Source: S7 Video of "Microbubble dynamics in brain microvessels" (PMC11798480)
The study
The authors perfuse juvenile rats (postnatal day 5-15, wild-type Wistar), just after death, with SonoVue microbubbles and a blue dye (Evans Blue or India ink), cut live cortical brain slices, apply ultrasound pulses like those used to open the blood-brain barrier, and film the bubbles inside small vessels with high-speed microscopy.

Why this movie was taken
It follows bubbles at the microsecond scale, through most of one relatively long, strong pulse (1 MHz, 1 MPa peak-negative pressure; about 50 cycles recorded). It is a single greyscale transmitted-light view through a 60x water-dipping objective, lit by 10-ns laser pulses, with no fluorescence. A microbubble lies in a microvessel, and a second bubble is nearby. Imaging is at 5 million frames per second, so frames are 0.2 µs apart; the printed clock runs from 0.2 to 51.2 µs. A scale bar is drawn, but its length is not given in the caption. The direction of the ultrasound is not stated for this movie.

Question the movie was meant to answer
How do the size, shape and position of the microbubbles, and the vessel around them, behave during the ultrasound pulse?

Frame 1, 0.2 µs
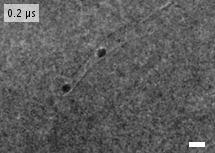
The system is a cortical microvessel in a freshly cut slice of juvenile rat brain, with two gas microbubbles close together along its course. The vessel's wall is a thin endothelial tube, which in brain is sealed by tight junctions and backed by basement membrane, pericytes and astrocyte endfeet; that sealed layer is the blood-brain barrier. Here only the wall's faint paired edges can be seen, running obliquely through the neuropil, and not its individual cells. With the animal dead and perfused, there is no heartbeat-driven flow, so motion on this timescale should come from the sound.

SonoVue bubbles are lipid-shelled sulfur hexafluoride. Their gas expands when pressure falls and compresses when it rises, about once per microsecond at 1 MHz, pushing and pulling on fluid, endothelium and surrounding tissue. The experiment asks how strongly the wall follows and whether the bubbles stay put.

Both bubbles are now compact and nearly round, dark because gas refracts light away, and each about half the scale bar across. One occupies much of the lumen; the other lies by the wall farther along, possibly in the same lumen or a branch. The wall shows no obvious bulge, so this looks like a resting or barely driven state, though one frame cannot fix the acoustic phase.

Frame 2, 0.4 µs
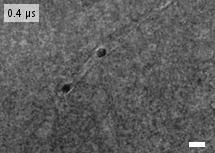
Neither bubble has clearly begun to oscillate, and the vessel is holding its shape. Both bubbles keep their positions and nearly their sizes. The one by the wall may be very slightly larger, but the difference is within the frame-to-frame speckle of the pulsed-laser light, which also makes the endothelial edges look fainter in places.

The interval is about a fifth of an acoustic cycle, long enough for gas driven hard at 1 MPa to swell or shrink visibly. The near-stillness therefore suggests that the main pressure swing has probably not yet reached the vessel, or that the pulse is still building. Two samples straddling a turning point of the oscillation could look similar, so the next frames must decide.

The wall still runs close alongside the farther bubble without a measurable bulge or inward pull, so these frames serve as a near-resting baseline for judging later bubble and wall movement.

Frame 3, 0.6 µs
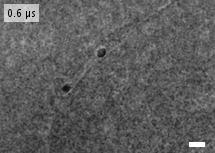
The bubbles and vessel remain essentially at rest. Both bubbles keep their size, rounded outline and position, and the endothelial wall beside the farther one is neither bulged nor drawn inward.

This third still sample weakens the earlier alternative that two frames had straddled a turning point. Three samples now span 0.4 µs, about two-fifths of a 1 MHz cycle, so gas oscillating with large amplitude should have changed diameter in at least one of them. More probably, the pressure wave has not yet reached this vessel or is still too weak for the shelled gas to respond visibly; oscillation smaller than the optical blur cannot be excluded.

The wall edge runs on between the two bubbles, which favours both lying along one lumen rather than in separate branches. If so, when driven, they could push on the same column of fluid and wall. The wall's fading near the other bubble is probably laser speckle, not displacement.

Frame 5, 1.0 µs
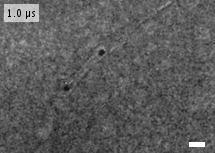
The ultrasound has now reached the vessel: both bubbles contract together, most probably in the first compression phase. They lose roughly a quarter of their diameter by 0.8 µs, which for near-spheres means more than half their gas volume, then stay about as small at 1.0 µs. Gas leaking through the lipid shell and dissolving would be far too slow for this, and simultaneous shrinkage of both bubbles points to a shared pressure rise. Re-expansion would confirm that the loss is reversible.

Neither bubble travels measurably along the lumen, so the response so far is volumetric. As the gas shrinks, lumen fluid must move in, the wall must follow inward, or both. The endothelial edges show no resolvable indentation; the edge beside the farther bubble fades and bright points appear on its opposite side, but speckle could explain both. Fluid flow along the open lumen probably supplies much of the lost volume, sparing the wall a large pull.

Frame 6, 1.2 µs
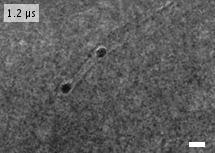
Both bubbles rebound together, which confirms that their contraction was reversible compression and not gas loss. Between 1.0 and 1.2 µs each widens by roughly two-fifths to a half, so its gas volume grows about two-and-a-half to three-and-a-half times. The partner is back at about its resting size, and the bubble farther along is slightly larger than at rest. Pressure has probably swung into rarefaction, with the gas and the inertia of the moving fluid carrying the expansion onward.

Their centres barely shift, so the motion is still pulsation in place. The paired endothelial edges run from one bubble to the other, strengthening the case for a shared lumen. The bubble described as beside the wall now appears to sit within this lumen and nearly span it.

With little clearance left, expansion should drive fluid along the vessel and press outward on the endothelium. A bright edge curves around that bubble, which could mean slight wall distension, but a diffraction rim would look similar.

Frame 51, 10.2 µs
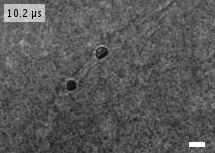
The bubbles now pulsate much harder, and the partner has caught up with its companion. In the first cycles the farther bubble swelled more, to just over a scale bar by 3.6 µs, while the partner expanded as an oval along the vessel and collapsed first. By about 7 µs the partner swelled nearly round and as wide, and from about 8 µs the farther bubble collapsed first. A wall that at first held the partner sideways and then yielded would fit, though this is a guess, because the wall's edge is not resolved at the bubble.

At 9.6 µs both peak at a little over a scale bar, about twice the 0.6-bar spacing of the vessel edges between them, so the endothelium is probably stretched outward every cycle. This weakens my guess that flow along the lumen spares the wall. The farther bubble then falls to about a quarter of its peak diameter by 10.0 µs, its partner to about two-fifths, and both regrow. Between them the paired edges persist, with no breach.

The farther bubble has moved about a third of a scale bar, mostly along the vessel toward its partner, which has hardly moved. Secondary Bjerknes attraction, the pull between bubbles pulsating in phase, fits this approach. Direct radiation force could contribute, and wall contact may be holding the partner.

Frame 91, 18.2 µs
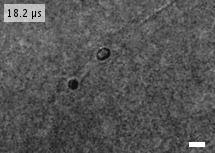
The pair keeps pulsating in a stable rhythm, with no sign of a bubble breaking up or of a lasting breach in the vessel. Eight cycles on, both bubbles return to about the same size at the same phase. At 17.6 µs they again swell to about the scale bar or slightly more, so the endothelium is probably still being stretched every cycle. The farther bubble again collapses first and deepest, to under a third of its peak diameter by 18.0 µs, lurching toward its partner and then mostly springing back.

The net approach has slowed to about a tenth of a scale bar, so confinement or viscous drag may now be countering the attraction. The partner shifts slightly across the vessel rather than along it, perhaps through radiation force or wall contact.

The partner is round at full expansion but oval along the vessel when small, both before and after this peak. Lumen confinement could cause this uneven contraction and regrowth, although a surface shape oscillation is possible. Paired wall edges persist between the bubbles, but subtle barrier damage would be invisible here.

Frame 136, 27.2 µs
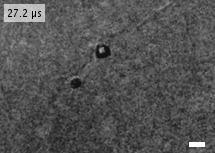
The pair is still pulsating as intact bubbles, but the partner's expansion has outgrown its companion's and its shape now repeats only every second cycle. At 26.6 µs it spans about one and a half scale bars, while the farther bubble still peaks near one. Shell disruption, gas uptake or a more compliant vessel could contribute. The endothelium beside the partner is probably stretched further: a bright rim hugs its outer side and seems to meet the wall's edge, though diffraction could add to it.

From about 22 µs the partner's expanded gas has a bright centre in one cycle (23.6 and 25.6 µs) and a dark one in the next (24.6 and 26.6 µs). Its smallest outline alternates too, elongated along the vessel at 24.0 and 26.0 µs and across it at 25.0 and 27.0 µs. This points to a surface oscillation at half the driving frequency, which steady lumen confinement or one-sided wall contact would not produce alone. On other ultrasound-driven microbubbles, half-frequency modes alternate between flattened and elongated shapes and can lead to repeated jets (PMC11999868); no jet is resolved here.

The farther bubble still collapses first, to a faint speck at 27.0 µs, then regrows. It lurches toward its partner and partly springs back, with a net approach of under a fifth of a scale bar, consistent with weak attraction against restraint. No breach is visible.

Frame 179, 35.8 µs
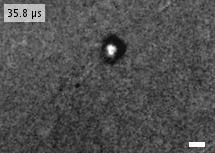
The bubbles have stopped closing in on each other, and the larger partner is now leaving the focal plane while being displaced within or against the vessel. From 29.4-29.6 µs its margin softens and a bright centre opens, while the companion's edge stays sharp, so the partner is probably moving in depth. It first shifts about 0.4 scale bar across the vessel, until about 31.6 µs. It then reverses and slides away from its companion, ending about half a scale bar farther from it. Attraction therefore no longer dominates; wall recoil, radiation force or jetting could move the partner. It may be pressing through the endothelium, but no breach is resolved.

The partner's peak reaches about two scale bars, exaggerated somewhat by defocus, probably stretching the wall further. When it shrinks, a faint rounded outline shows on the side it first pressed toward, perhaps wall that has not sprung back. It falls to a faint, uneven smudge by 35.0 µs and regrows as one outline; brief fragmentation and re-merging is possible.

The companion's peak drops to about 0.8 scale bar near 31-33 µs, just as the partner's is largest, so one bubble may be damping the other. The partner's collapse lags: at 35.8 µs the companion is already a speck while the partner remains large. That mismatch would weaken in-phase attraction. A tiny dark spot behind the companion was already there in earlier cycles, so it is probably a fixed structure, not a newly shed fragment.

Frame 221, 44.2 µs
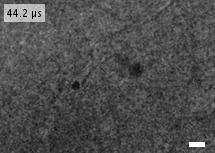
The larger partner has repeatedly broken into lobes and has probably been driven out of the vessel into the surrounding neuropil. Between 36.4 and 39.8 µs it expands with two or more lobes, is a single ring again at 40.6 µs, turns uneven at 41.4-42.8 µs and is single at 43.6 µs, so fragments probably form, swell side by side and re-merge. At full expansion at 43.6 µs it sits about one and three-quarter scale bars to the side of the vessel's line, which it still overlapped eight cycles ago. An unseen branch could mimic escape, because no breach is resolved.

With the partner gone, the vessel at its old site keeps a rounded outline about a scale bar across, on the side away from its exit and about half a scale bar beyond the earlier edge. This is probably wall or tissue left bulged. Toward the companion the paired edges keep their 0.6-bar spacing.

Radiation force or jetting during lopsided collapse could drive the exit. The companion has hardly moved, so attraction between the pair is not in control. The partner still expands to about two scale bars, though blur exaggerates this, and collapses after the companion. The companion is back to a peak near one scale bar, round and intact.

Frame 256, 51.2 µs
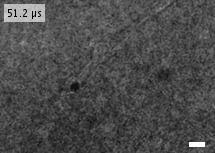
The larger partner has almost certainly left its original vessel and is still travelling, apparently shedding gas as it goes. In seven cycles it moved nearly two scale bars, and at full expansion its distance from the vessel's line has roughly doubled, to nearly three and a half. A wall bulge that large is unlikely, though an unseen branch remains possible. It remains a soft dark ring with a bright centre, as expected for a bubble still out of focus, so it has probably left the plane of the vessel.

The place where the partner lay at 44.2 µs still darkens with every expansion and clears with every collapse after the partner has moved on. Pulsing in step with the sound marks it as gas, so daughter bubbles were probably left behind and not all the fragments re-merge.

The companion stays put, peaks near one scale bar, collapses to a speck by 50.8 µs and regrows by 51.2 µs; the partner collapses about 0.2 µs later. Direct radiation force or repeated jetting could drive the partner, with the smaller companion perhaps held by its vessel. Near the companion the paired wall edges persist, and the rounded outline at the partner's old site has not closed by the end. Any puncture, endothelial injury or leakage remains unresolved, and both bubbles are still responding when recording ends.

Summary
Two lipid-shelled gas bubbles in a cortical microvessel convert pressure swings into pulsation, pushing on fluid and endothelium. They sat still until 0.6 µs, shrank together by 0.8-1.0 µs and rebounded at 1.2 µs, so the volume loss was reversible. They then pulsed about once per microsecond, as expected at 1 MHz. By 9.6 µs each peaked at about twice the 0.6-bar spacing of the vessel edges, which probably stretched the wall every cycle. The pair first closed in, fitting secondary Bjerknes attraction.

The partner, at first an oval along the vessel, became round and outgrew its companion, and from about 22 µs its shape repeated only every second cycle. From about 29.5 µs it blurred, probably moving in depth, and peaked near two scale bars. It shifted to one side, reversed, broke into lobes and re-merged, and by 44.2 µs had probably entered the neuropil. By the end it lay about four scale bars from its start, with pulsating gas left behind it. The companion shifted only about half a scale bar, stayed in or near the vessel and still pulsated.

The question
The movie answers the question clearly for bubble size and in-plane position, fairly well for shape, and partly for the vessel. Frames at 0.2, 1.0 and 1.2 µs show rest, compression and rebound; those at 22-28 µs the alternating shape; those at 36.4-39.8 µs the lobes; and those at 35.8-51.2 µs the departure. Sampling five times per cycle can miss the true extremes, and defocus inflates the partner's late size.

Stretching at peak is inferred from bubble width. Between the bubbles the vessel kept its 0.6-bar edge spacing but was nudged sideways by about a tenth of a scale bar, toward the side of the partner's exit. At the partner's old site a rounded outline about a scale bar across remained to the end, probably a bulge that had not sprung back. No puncture is resolved and barrier integrity is untested. In chick membrane vessels, bubbles that left the vessel were usually followed by red-cell leakage (PMC10945333).

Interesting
1. The half-frequency shape change preceded the escape by about seven cycles. Such modes on other microbubbles can drive repeated jets (PMC11999868), so jets may have weakened the wall before the partner's size and blur jumped near 29-30 µs. The alternation is clear; the link to escape is a guess. Faster filming with labelled endothelium and basement membrane could show whether a jet and a tear coincide.

2. Similar bubbles in apparently one vessel had opposite fates. Local wall support, such as pericytes, may differ, or the partner's larger size alone may have made it escape. The companion also drifted slightly toward the exit side, so a shared radiation force, which normally acts along the sound (PMC7605868), may push both. The divergence is clear; its cause is not. Recording the sound's direction and comparing size-matched bubbles at pericyte-covered and bare sites would test this.

3. A spot on the partner's path kept pulsing after it moved on, so it probably seeded gas in the neuropil, which could extend injury beyond the vessel. Confidence is moderate to high that gas was left, lower that it lies outside every vessel, because an unseen branch is possible. Imaging the site in three dimensions afterwards, with vessel, tracer and cell-death labels, could locate gas, leakage and damage.

